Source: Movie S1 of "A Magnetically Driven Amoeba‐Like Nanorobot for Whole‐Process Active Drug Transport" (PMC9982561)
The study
The authors build soft nanoparticles about 185 nm across, called amNRs, with a polyphosphoester core holding magnetic iron-based nanocubes and a drug or dye. They test how the particles behave in blood, tumour tissue and tumour cells, with and without magnetic fields.

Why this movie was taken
It is one of two live recordings of the particles in a living, anaesthetised mouse carrying an MDA-MB-231 (human breast cancer) tumour in a dorsal skin fold window chamber. Particles labelled with the dye DiD (red) were injected into a tail vein, and imaging on a spinning-disk confocal microscope began about 1 h later. Red shows only the particles; vessels and cells have no separate label. The pair compares no magnet with a cylindrical magnet applied to the tumour; this is probably the no-magnet recording, but neither the caption nor the frames say so. Single panel; the printed clock runs from 0:00:00 to 0:59:54 (h:min:s), about 8 s per frame if evenly spaced. Scale bar 100 µm.

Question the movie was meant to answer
Where is the particle signal in the tumour window, and does its distribution change over about an hour?

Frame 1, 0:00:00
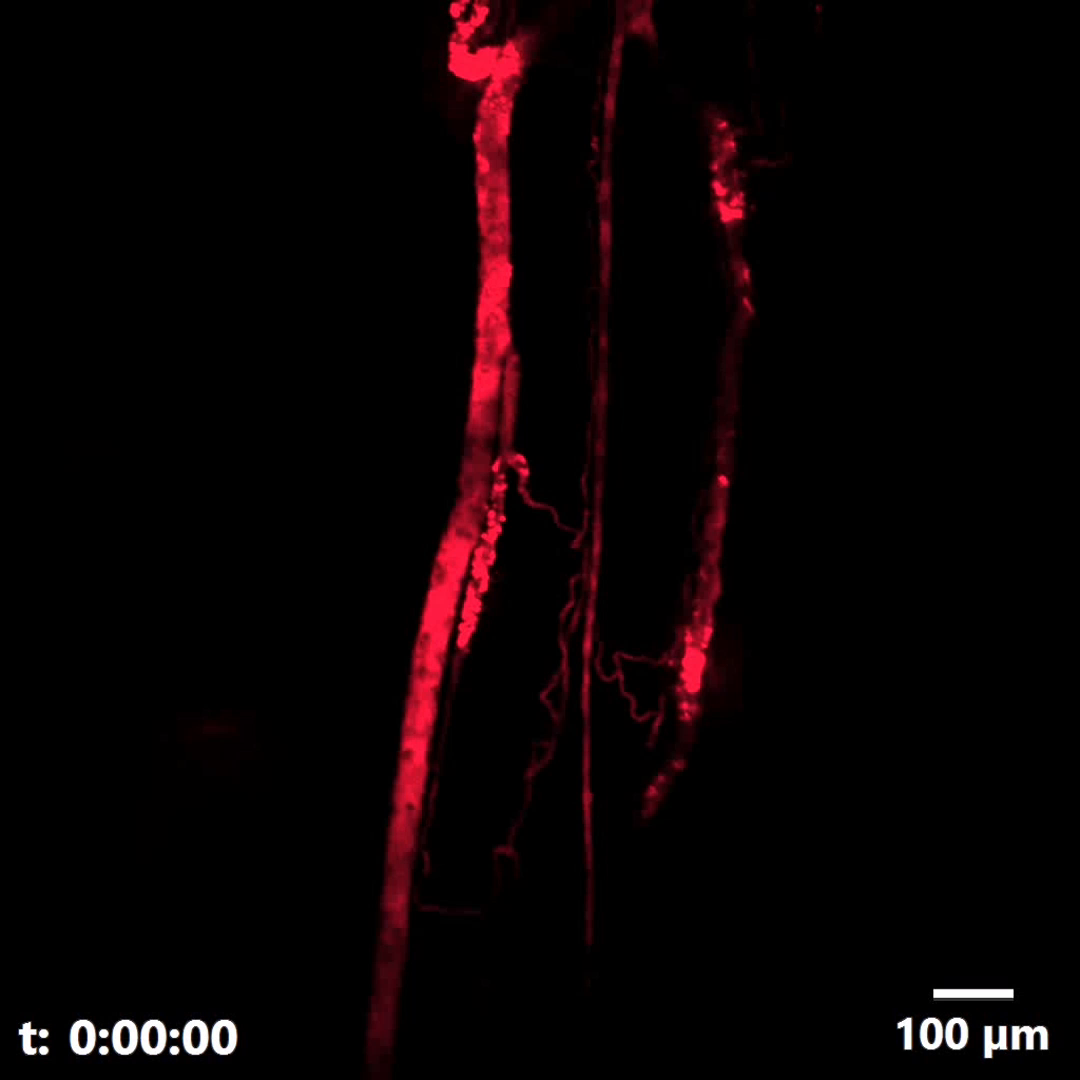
The system is the blood supply of a human breast tumour growing in a mouse skin fold, carrying injected amNRs. In such tissue, arterioles feed capillaries that drain into venules. Particles of about 185 nm are too large to cross intact continuous endothelium readily; they would enter tissue mainly through the gaps that tumour vessels often have, while phagocytes, chiefly in liver and spleen, clear them from blood. The recording asks whether the particles stay in vessels, collect at their walls or reach the tissue.

About an hour after injection, many amNRs still appear to be in the blood: DiD fills a vessel roughly 40 µm wide, a straight one beside it about 11 µm wide, and fine winding branches of capillary calibre. The wide one is probably a venule and the straight one perhaps an arteriole, although one frame cannot show flow direction. Small dark gaps in the wide vessel's signal are probably blood cells excluding the particles.

The particles are also concentrated in bright, roughly cell-sized grains packed along certain segments: a short coiled vessel joining the wide vessel's upper end, the narrow channel beside it, and the far vessel. These could be phagocytes or endothelial cells that took them up, or stalled aggregates. The tissue between vessels is dark, but a faint diffuse patch lies about 0.2 mm to the far side of the wide vessel, so a little signal may already be in tissue or in deeper, unfocused vessels.

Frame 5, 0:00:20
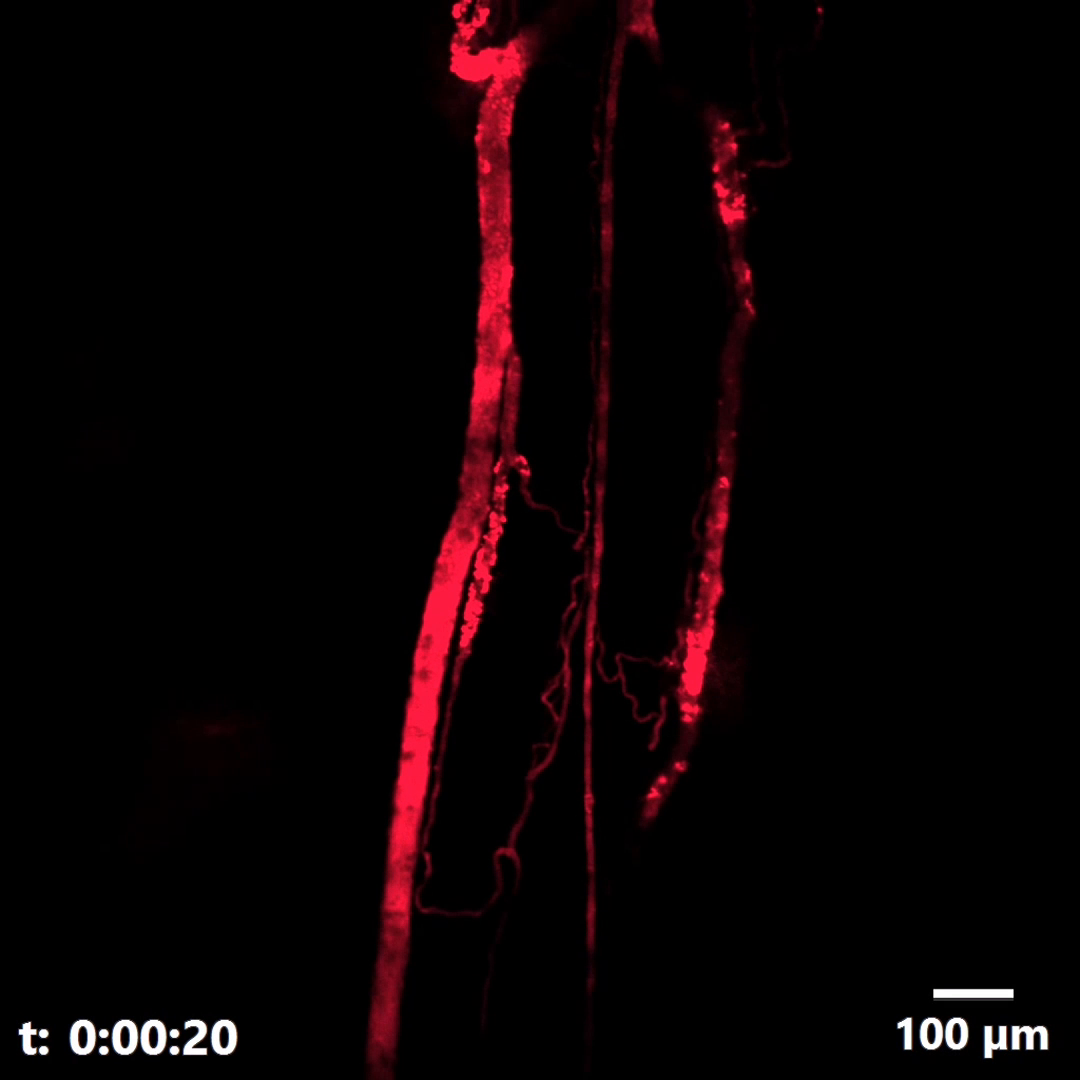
The particles remain confined to the vessels over these 20 s, and the grain-like deposits hold their places and shapes. In most venules, blood covers hundreds of micrometres per second, so grains carried freely in the stream would have left within a second or two. They are therefore probably held at the wall, inside attached phagocytes or endothelial cells, or are aggregates stuck in poorly flowing segments.

A continuous capillary path is now clearer: a winding branch beside the straight vessel loops across and runs back along the wide one toward the grain-packed channel. The thin vessels brighten together within seconds, so this could be a slight focus or display change rather than fresh filling.

The dark gaps in the wide vessel are discrete, around 10 µm across, and keep their places throughout these 20 s. Red cells in fast flow would blur, and rolling leukocytes would have travelled far along the vessel, so the gaps are more likely leukocytes firmly attached to the wall and displacing the particle-filled plasma. The tissue between vessels stays dark, with no detectable leakage.

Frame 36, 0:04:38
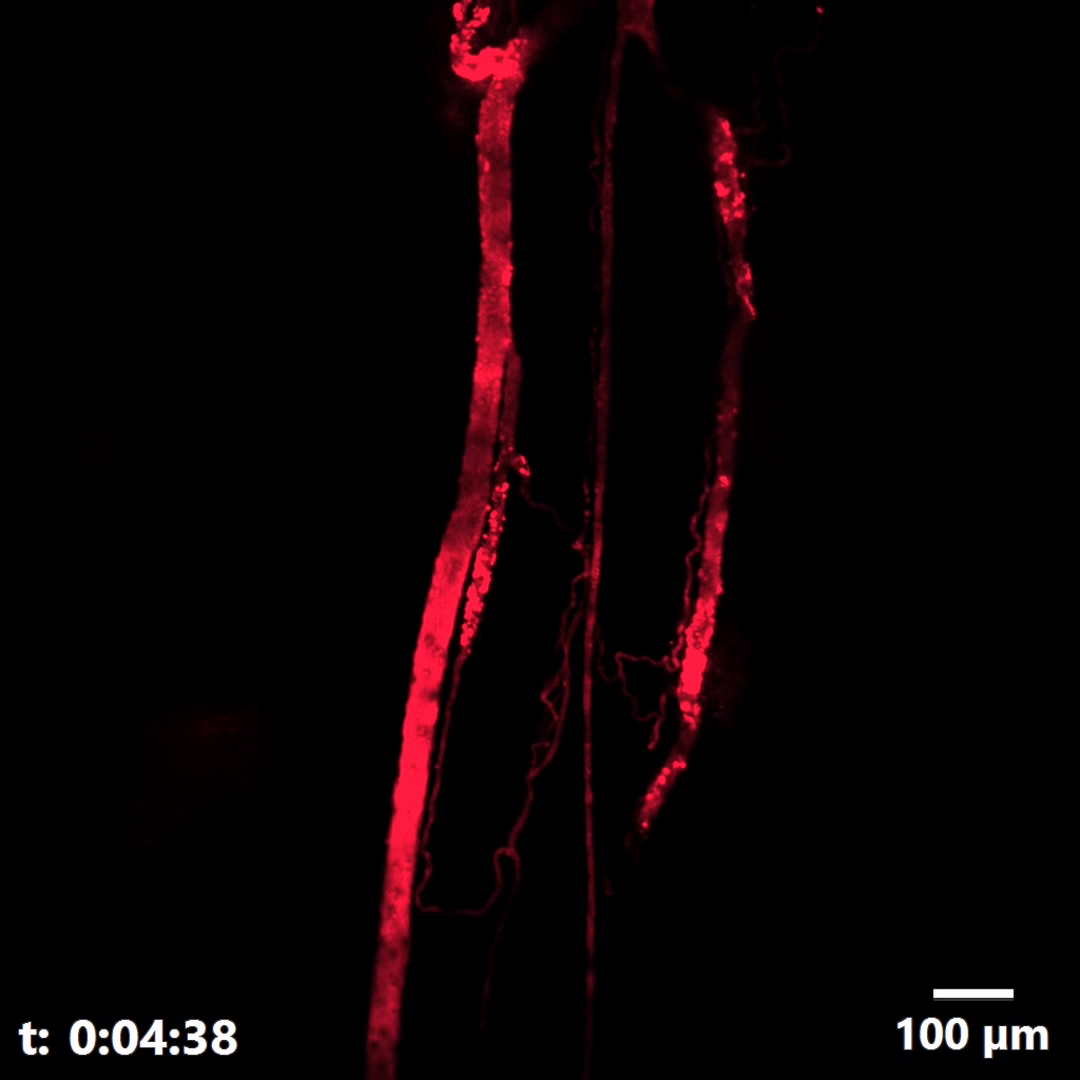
The amNRs remain inside the vessels over these four minutes, and most grains in the narrow channel beside the wide vessel keep their places, which strengthens the case that they are held there rather than carried by the blood. Only the faint patch beyond the wide vessel brightens slightly, so any escape is very small so far.

The far vessel changes gradually: its tapering lower end goes from a few grains to a short row, its signal rising by about half, and the grains in its brightest stretch become more distinct. Particle-laden cells or aggregates may be arriving and lodging there. However, a capillary beside this vessel sharpens while the upper cross-branch, the straight vessel and the upper wide vessel dim, so a slight focal shift could produce much of this.

In the wide vessel, individual dark cell-sized gaps can be followed from frame to frame; they keep their shapes for tens of seconds and shift only a few micrometres a minute. Cells carried or rolled by blood would cross the field in seconds. These are more likely leukocytes attached to the inner wall and crawling, or cells lying against the outside and shading it, so they say nothing about how fast the blood itself flows.

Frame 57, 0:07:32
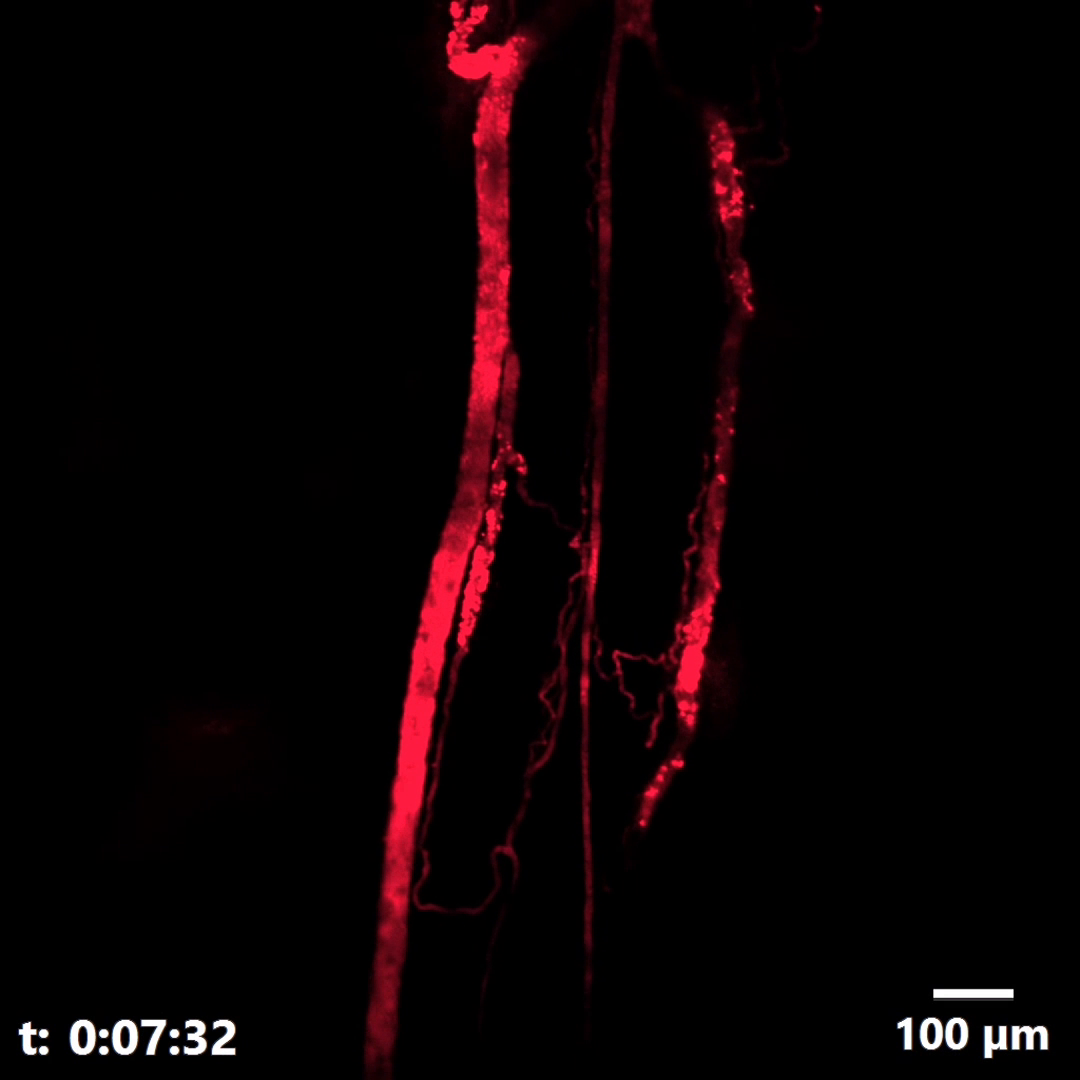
The amNRs stay inside the vessels, and little redistributes over these three minutes. The grains in the lower end of the far vessel, which had recently become a short row, now keep nearly the same spacing. If they did lodge there, they are now held, perhaps inside adherent cells or as aggregates in a poorly flowing stretch, and no clear further build-up follows.

In the wide vessel, several dark gaps persist through the whole interval, creeping a few micrometres a minute; two of them drift together into a larger dark patch below the bend while others fade near the lower end. Such slow, independent movement fits leukocytes crawling on the wall better than cells passing in the stream. The loss of some gaps could mean that cells left the focal plane, detached or migrated out.

The straight vessel brightens near its junction with the winding capillaries, but the tissue also shifts by several micrometres, so a change of focal plane is more likely than local accumulation. The faint haze beside the far vessel's brightest stretch does not spread, so it gives no evidence of progressive leakage there.

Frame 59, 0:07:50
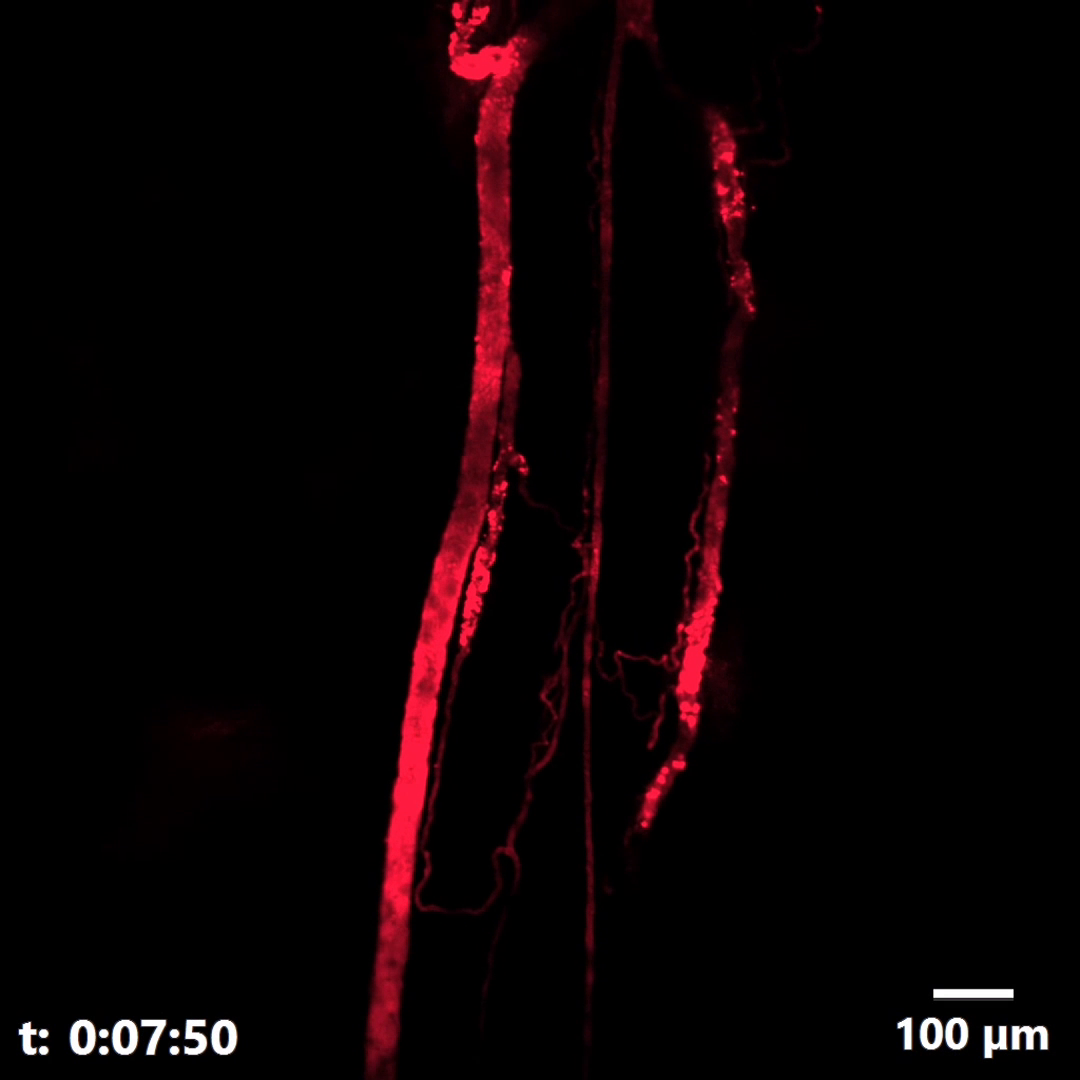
The amNRs show no net redistribution over these 18 s: the grains in the side channel and far vessel keep their order and spacing, and no spreading signal appears in the tissue between vessels. That fits particles held at the wall or in stalled segments.

The straight vessel loses its recent brightening near the capillary junction, and the adjoining winding capillaries dim with it. Reversal this quick argues against particles having accumulated there and favours a small focal shift.

In the wide vessel, the dark cell-sized gaps are essentially the same ones in the same places; those just below the bend merely stand out better because the surrounding signal is less saturated. Cells in flowing blood would have been replaced many times in 18 s, so these are probably leukocytes attached to the wall, moving too slowly for this interval to show.

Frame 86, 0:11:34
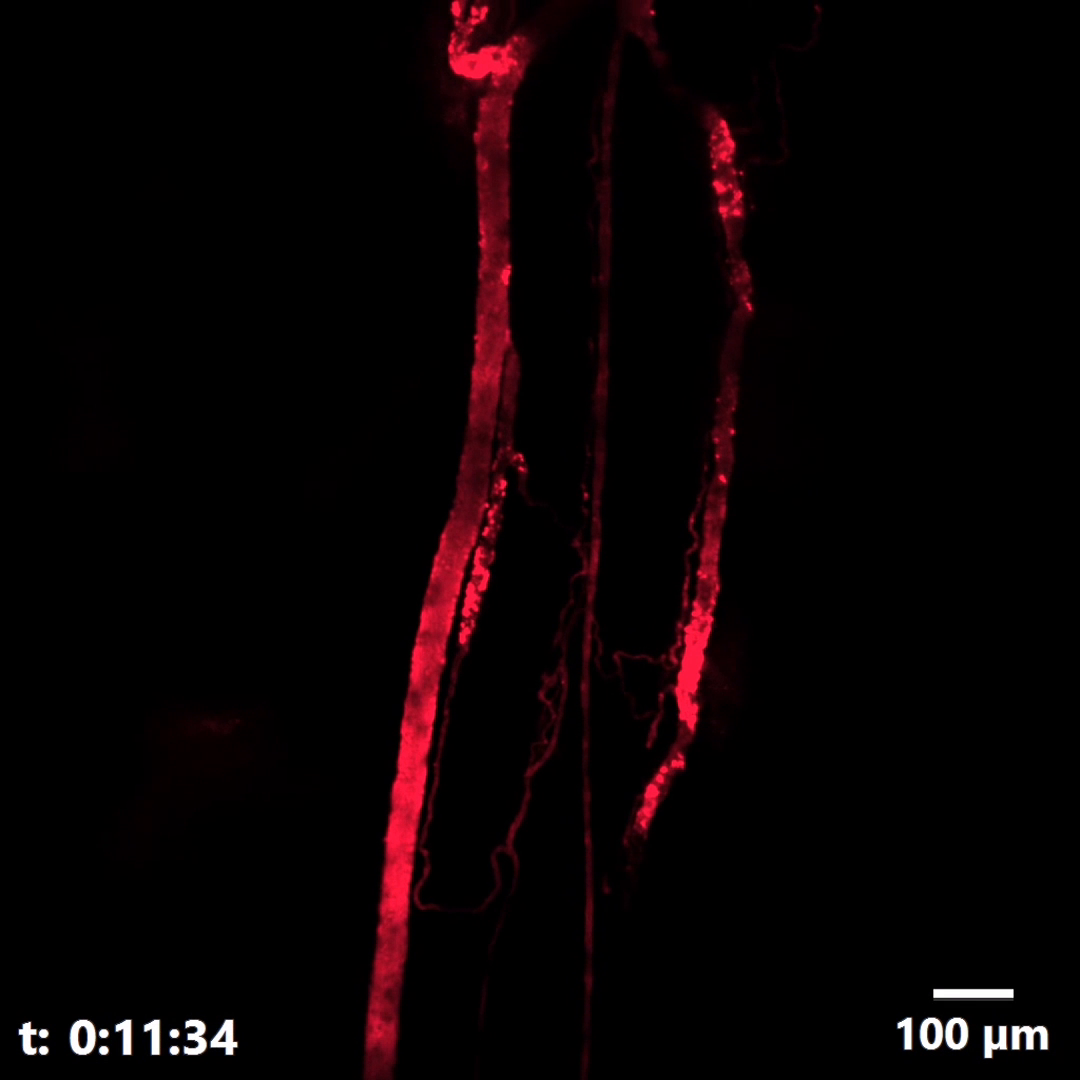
The blood signal begins to part from the retained deposits over these nearly four minutes. The upper wide vessel loses about a quarter of its brightness and the straight vessel a similar share, which could mean fewer circulating amNRs or a drift out of focus; the wide vessel's lower half stays bright, but it is largely saturated and could hide a loss. Most grains in the side channel keep their order, and a bright spot on the wide vessel's edge above it stays put, so some particles are probably held in endothelial cells or attached phagocytes there too.

The far vessel's tapering lower end gains: its grains look more closely packed, its signal rises by about a fifth, and a faint continuation shows beyond them. A dim link also begins to show between the far vessel's upper end and the junction at the top of the straight vessel. Lodging of particle-laden cells would explain the first, but focal drift could explain both.

Dark gaps below the bend persist and creep along the wide vessel, as crawling leukocytes would. Very faint diffuse signal rises beside the coiled deposit and outside the far vessel, a first hint of slow escape.

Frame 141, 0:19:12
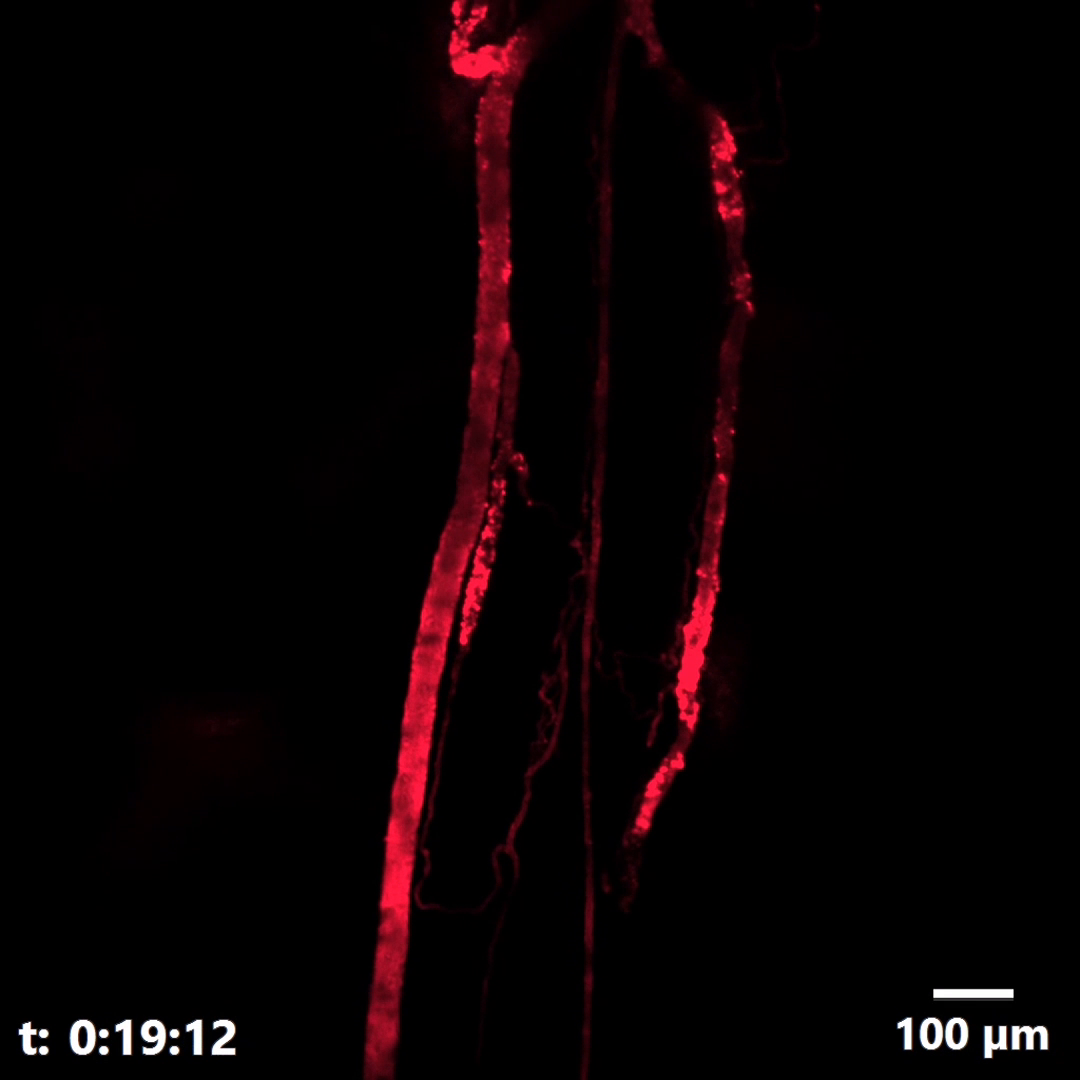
Retained and extravascular signal both rise slowly over these seven and a half minutes, while the blood signal declines. The wide vessel's lower half, steady until now, loses about a tenth of its brightness and its upper half settles at little more than half its starting level. Enough particles still circulate more than an hour after injection to outline it, but part of the pool may be leaving the blood, or the vessel may be drifting out of focus.

The grain packs keep their positions. The far vessel's lower row becomes brighter and fuller, so continued lodging or uptake there is plausible. The speckled continuation beyond it also lengthens, but it brightens just when the wide vessel flickers dimmer, so a shifting focal plane helps to reveal it. The link between the far vessel's upper end and the straight vessel's top doubles in brightness, suggesting that these vessels join, although one could cross above the other.

Dark gaps creep along the wide vessel as before. The area of tissue with detectable faint signal grows by about 40%, most clearly outside the far vessel and in the patch beyond the wide vessel. This steady rise does not follow the focal flicker and fits slow leakage, though deeper signal remains possible.

